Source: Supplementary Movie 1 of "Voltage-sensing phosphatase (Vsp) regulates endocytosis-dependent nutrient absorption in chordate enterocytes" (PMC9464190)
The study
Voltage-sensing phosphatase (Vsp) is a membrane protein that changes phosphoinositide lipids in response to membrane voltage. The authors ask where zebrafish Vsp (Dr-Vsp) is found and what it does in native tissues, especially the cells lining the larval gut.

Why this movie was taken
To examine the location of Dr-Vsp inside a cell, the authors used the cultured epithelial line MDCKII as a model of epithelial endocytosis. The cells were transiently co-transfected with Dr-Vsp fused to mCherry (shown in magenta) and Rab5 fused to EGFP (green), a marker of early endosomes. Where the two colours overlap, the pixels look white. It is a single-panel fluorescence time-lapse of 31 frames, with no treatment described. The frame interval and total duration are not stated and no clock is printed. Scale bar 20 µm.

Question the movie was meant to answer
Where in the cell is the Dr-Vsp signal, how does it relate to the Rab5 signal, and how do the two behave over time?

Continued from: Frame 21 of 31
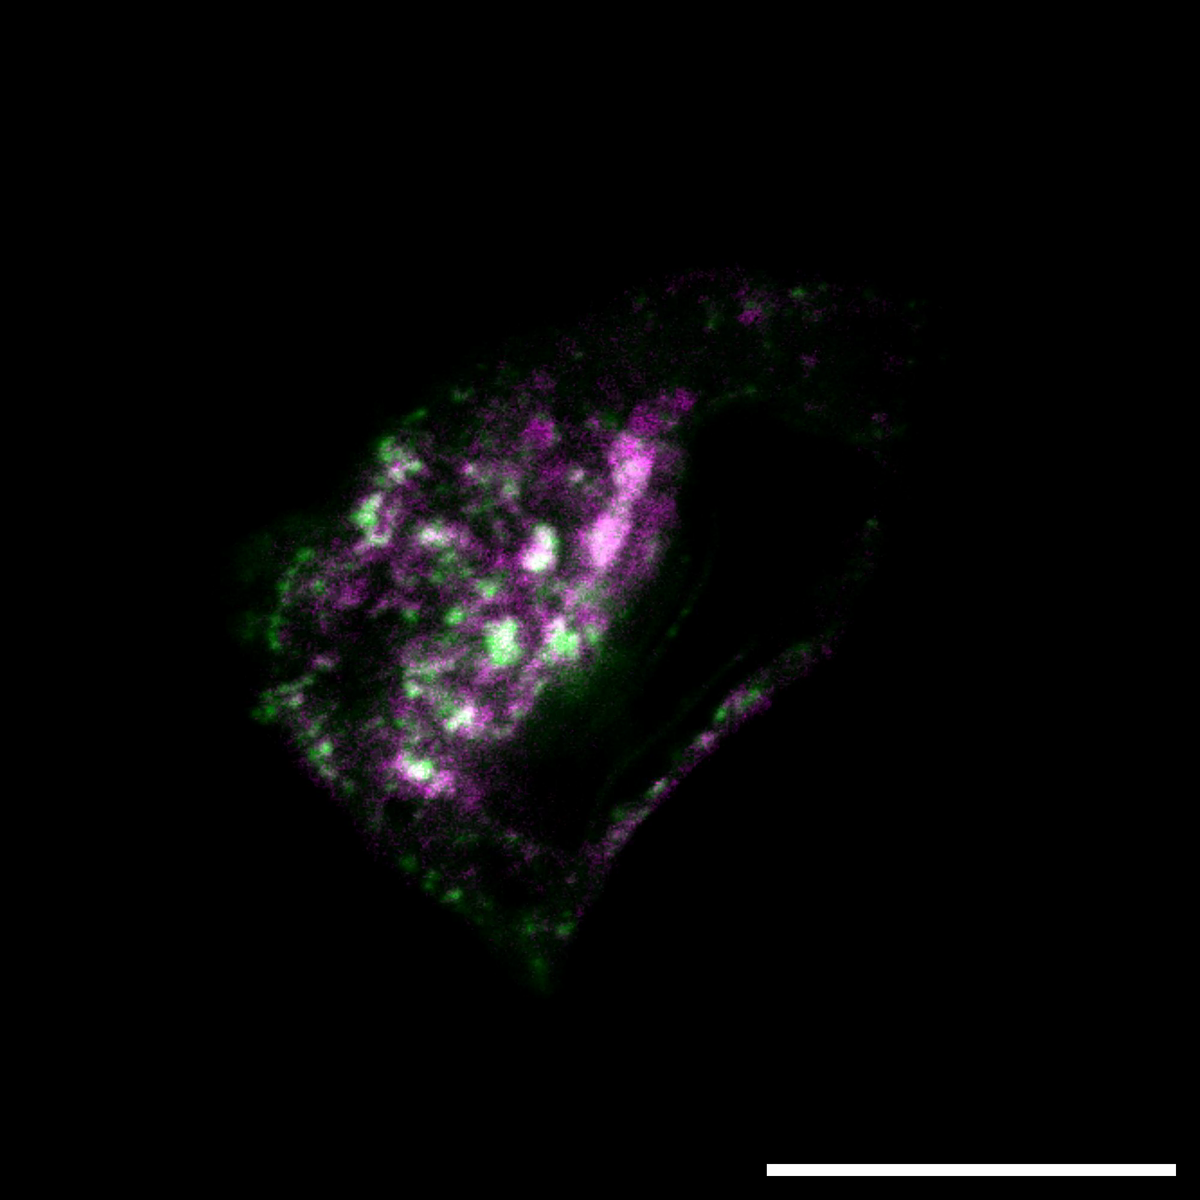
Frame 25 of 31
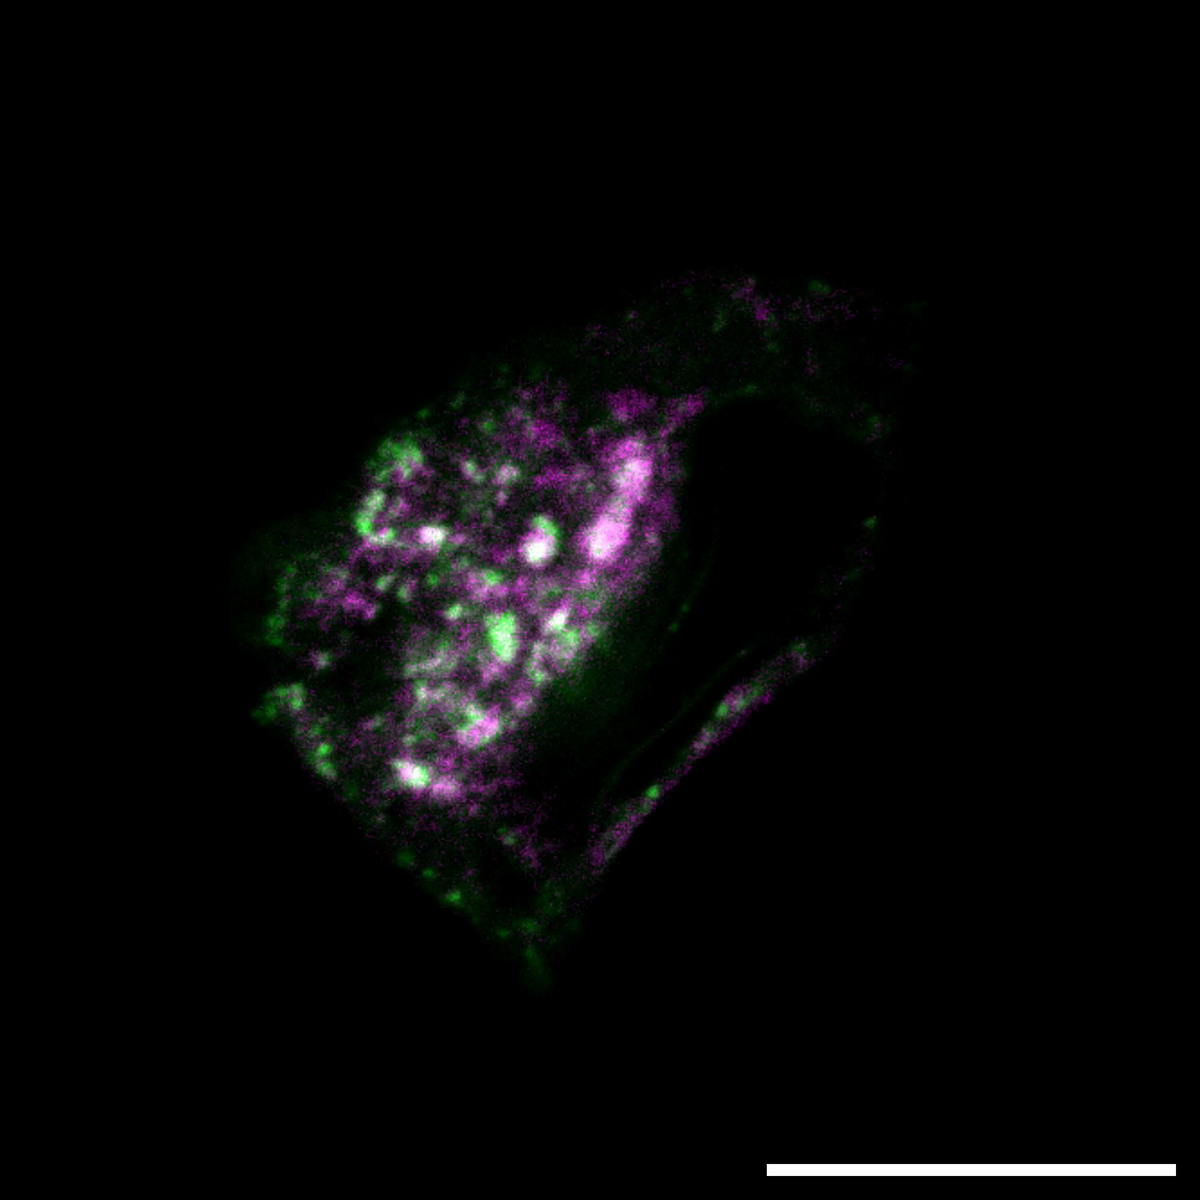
The large Rab5 endosome nearest the nucleus is loosening instead of consolidating. Its Dr-Vsp-containing patch becomes a distinct double-positive spot by the second frame, with a faint trail of membrane leading down from it, while the Rab5-rich remainder dims by about a fifth. This weakens my last note's reading of a fusing carrier: a docked vesicle detaching, reshaping of the body, or part of it leaving focus fits better. Its large Rab5-rich neighbour holds position.

In the tilted pair, a round Dr-Vsp-rich lobe keeps a Rab5-rich crescent through these frames, favouring a lasting subdomain or docked endosome over mixing; early endosomes are known to keep Rab5 and its effectors in restricted membrane domains (PMC514490). Toward the cell's lower end, a double-positive cluster becomes relatively richer in Dr-Vsp. Rab5 release during maturation is possible, but so is rearrangement of vesicles.

The nuclear-side band now carries both markers along its length. Its Rab5 has kept rising while its Dr-Vsp is steady, and equally distinct Rab5-poor Dr-Vsp bodies close by argue against bleed-through, so this is probably real Rab5 on the band or on membranes packed against it. At its end, a rounded Dr-Vsp body separates from the band and from a thin strand, arguing against stable fusion.

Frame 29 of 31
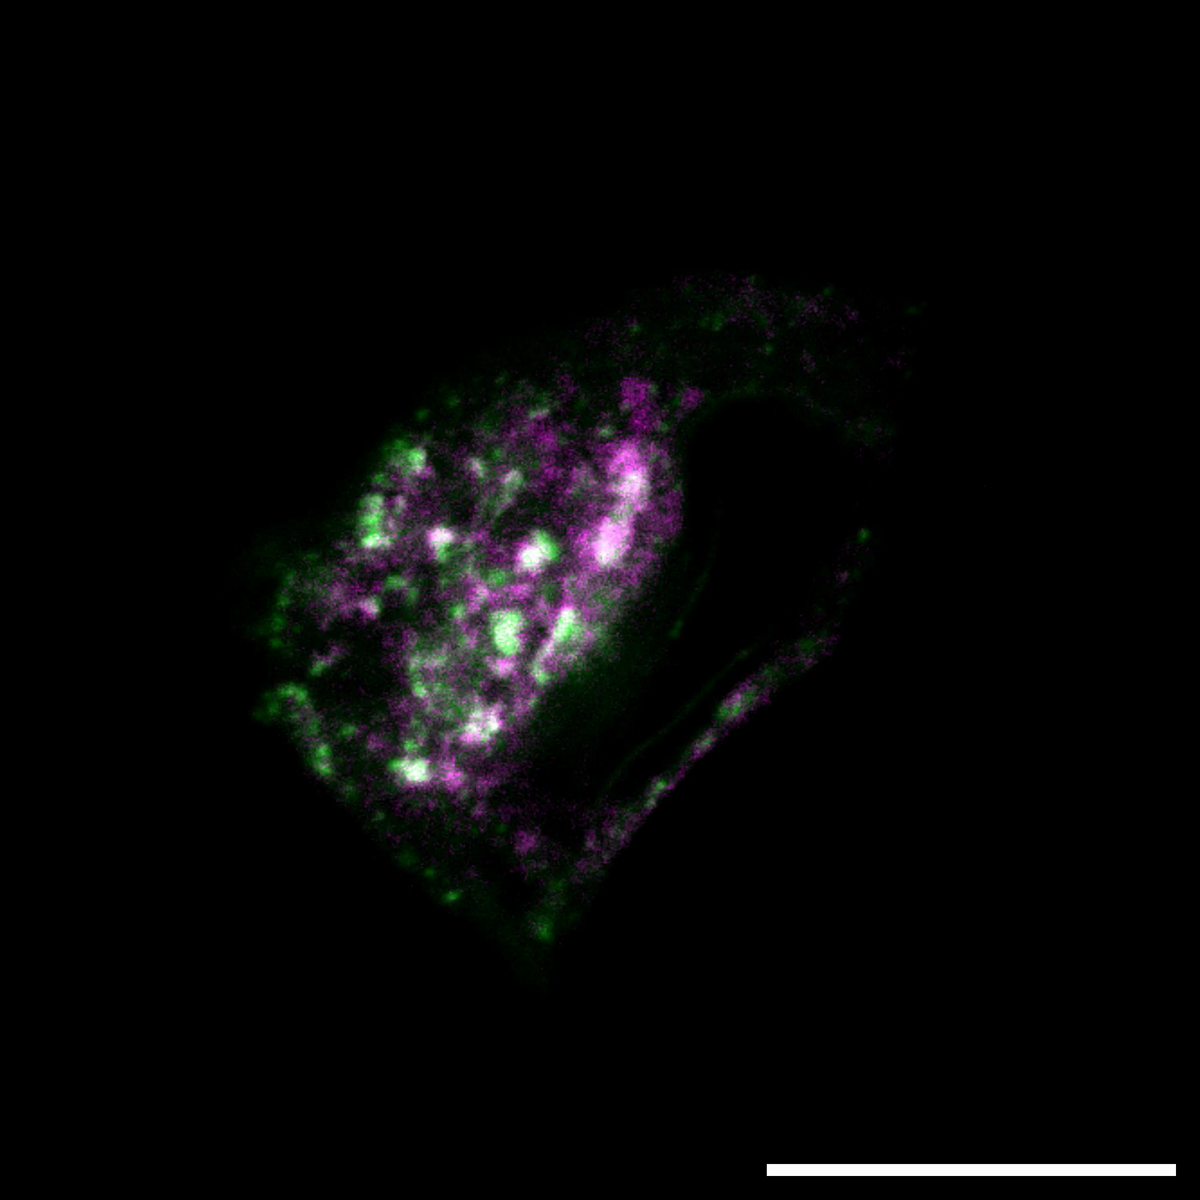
The endosome nearest the nucleus is remodelling into an elongated structure, not simply scattering. Its double-positive spot connects to a thin, straight strand about 3 µm long, continuous by frame 27 and still there in the last frame. The strand carries Rab5 as well as Dr-Vsp and runs along the side of the old body facing away from the nucleus, then down to the nuclear border, while the hazy remainder on the nuclear side dims. Persistence over three frames favours a tubule carrying both markers over vesicles passing in line, although the edge of a flattened endosome could look the same.

In the tilted pair, the Rab5 crescent swings from the top of the Dr-Vsp-rich lobe to its side without blending in, so the two-part body is probably turning. The cluster toward the cell's lower end returns to a more even mix of markers, which weakens Rab5 release by maturation and favours rearranging vesicles.

The nuclear-side band stays in place and stays double-positive, and the rounded Dr-Vsp bodies beyond its end shift but still gain no clear Rab5.

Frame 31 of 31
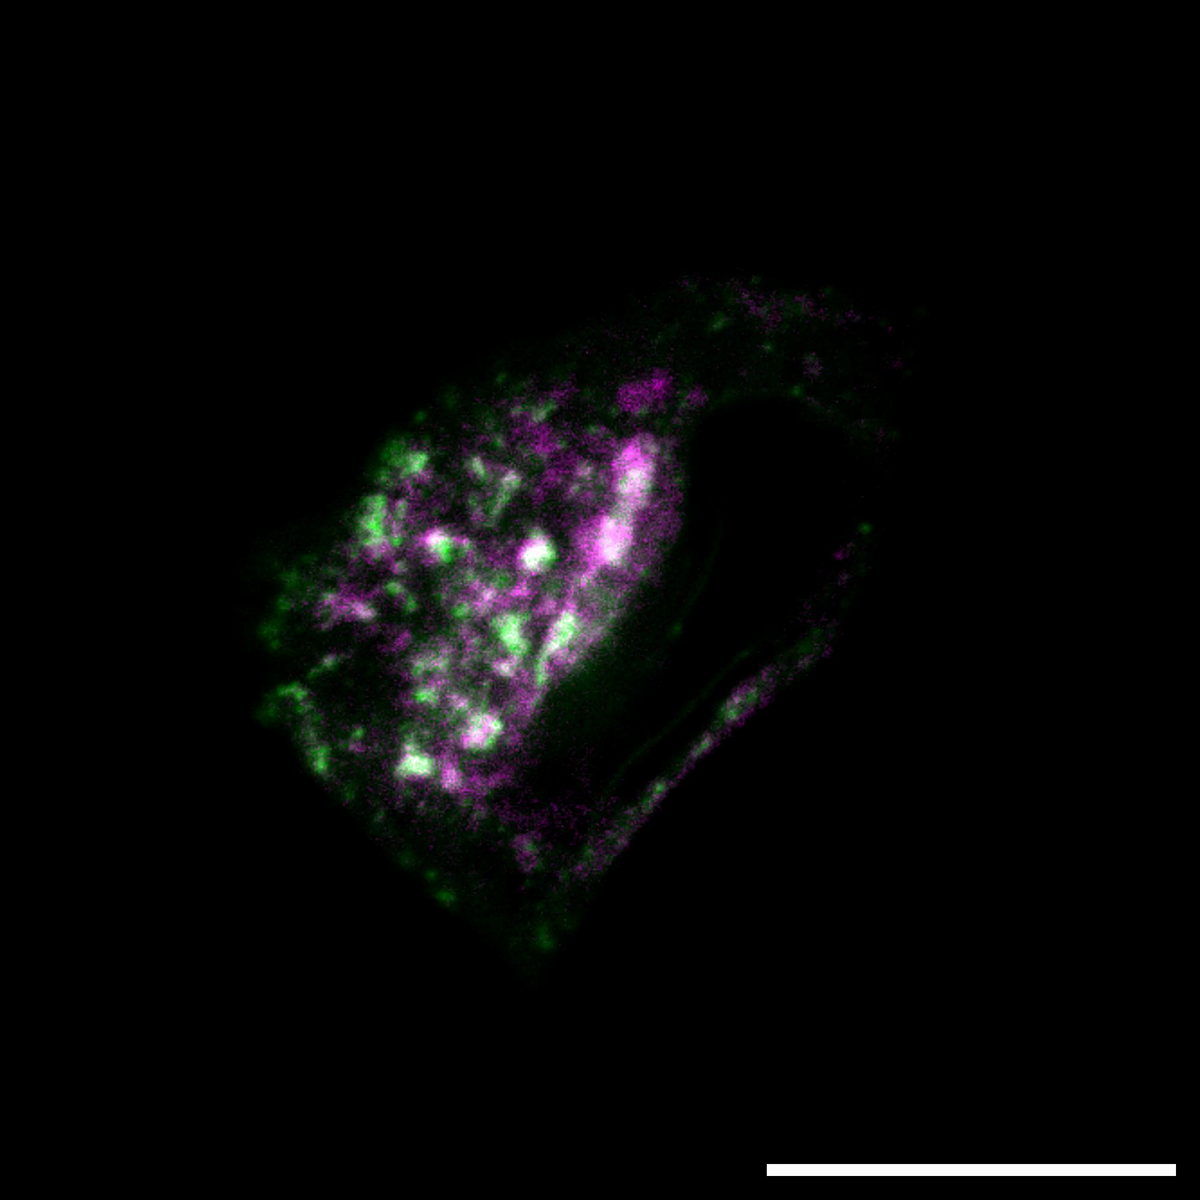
The endosome nearest the nucleus keeps its elongated form, now a broader Rab5-rich upper body narrowing into a thin tail that carries some Dr-Vsp. This strengthens the tubule reading, since early endosomes in other cells extend tubules to sort membrane proteins, but no carrier is seen leaving. In the last frame a faint line carrying Dr-Vsp and some Rab5 spans the gap to the nuclear-side band. Similar faint Dr-Vsp lines came and went in earlier frames, so it could be a recurring connection or just aligned membranes.

The large Rab5-rich neighbour stays in place but becomes narrower and irregular, through remodelling or a focus shift. In the tilted pair, the Rab5 crescent shrinks to a thin lower rim, fitting continued turning, though merging is not excluded. A smaller double-positive body nearer the margin resolves into Dr-Vsp-rich and Rab5-rich parts.

The rounded Dr-Vsp bodies rearrange, still without clear Rab5, and the diffuse Dr-Vsp rim along the margin facing away from the nucleus is almost gone. Overall, Dr-Vsp persistently occupies part of the early endosomal system, a nuclear-side band that has come to carry Rab5, and separate Rab5-poor bodies; its phosphatase activity there is untested by this movie.

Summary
Early endosomes receive membrane proteins taken up from the cell surface, then recycle them or pass them toward lysosomes; Rab5 organises their docking and fusion. In this MDCKII cell, part of the Dr-Vsp pool occupies Rab5 endosomes throughout frames 1–31. The largest double-positive bodies sit beside the probable nucleus and keep their places while smaller puncta rearrange. Two neighbours draw together by frame 5, but usually show a Dr-Vsp-rich lobe and a Rab5-richer lobe or crescent through frame 29, fitting docking or a lasting subdomain better than full mixing; the crescent is only a thin rim at frame 31. The endosome nearest the nucleus becomes Rab5-rich by frame 17, loosens by 25 and is elongated with a tail by 27–31, probably a tubule. A nuclear-side Dr-Vsp band starts with little Rab5 but gains it steadily from about frame 7 and is clearly double-positive by frames 15–17; nearby rounded Dr-Vsp bodies stay Rab5-poor. Meanwhile a diffuse Dr-Vsp rim along the margin facing away from the nucleus fades while the cell interior keeps its Dr-Vsp. Time intervals are unknown, so no rates can be given.

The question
The movie answers partly. Dr-Vsp is mostly intracellular, with a rim along part of the cell margin that is lost over the movie. It overlaps Rab5 on large perinuclear endosomes in every frame. The fine-scale match between the markers is steady (correlation about 0.64) and vanishes when one image is displaced by about 2 µm, so it is not chance crowding. The two proteins stay associated while endosomes turn, cluster and change shape, but their relative amounts vary. Overlap is incomplete: many small Rab5 puncta have little Dr-Vsp, and the rounded Dr-Vsp bodies lack clear Rab5. One overexpressing cell in one optical plane cannot show uptake from the surface, confirmed fusion, the identity of the band or rounded bodies, or phosphatase activity.

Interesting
First, the band's Rab5 above its surroundings rises about fivefold, while its Dr-Vsp rises by roughly half, mostly before frame 9. Bleed-through is unlikely, because the rounded bodies show almost no Rab5 for a comparable Dr-Vsp signal. A Rab5-rich body touching the band dims between frames 13 and 19, so its membrane may have joined, or the plane may have shifted. The band could be Golgi or recycling membrane exchanging cargo with early endosomes. I am sure of the change but not its cause. Golgi, Rab11 and Rab7 markers and z-stacks would test this.

Second, the two-part endosome may keep Dr-Vsp and Rab5 in separate domains, perhaps restricting which lipids the enzyme meets, or may be two endosomes in prolonged contact; Rab5 vesicles elsewhere make transient kiss-and-run contacts with sorting endosomes (PMC9359993). Confidence is moderate to low. Super-resolution imaging, PI3P and PI(3,4,5)P3 sensors, and a phosphatase-dead Dr-Vsp would help.

Third, Dr-Vsp along the margin facing away from the nucleus falls to about a fifth of its starting level while Rab5 there doubles. The cell's outline shrinks by about 12%, with its far tip withdrawing about 2.6 µm. The companion cell with Rab11 also loses edge Dr-Vsp, by about 40%, without shrinking, so retraction alone does not explain it. Dr-Vsp could be moving inward, or thin edges could be bleaching, light-stressed or leaving focus, and the black background exaggerates loss of dim signal. Confidence in the change is high and in its cause low. Surface-labelled Dr-Vsp, an endocytosis inhibitor and low-light volume imaging would distinguish these.

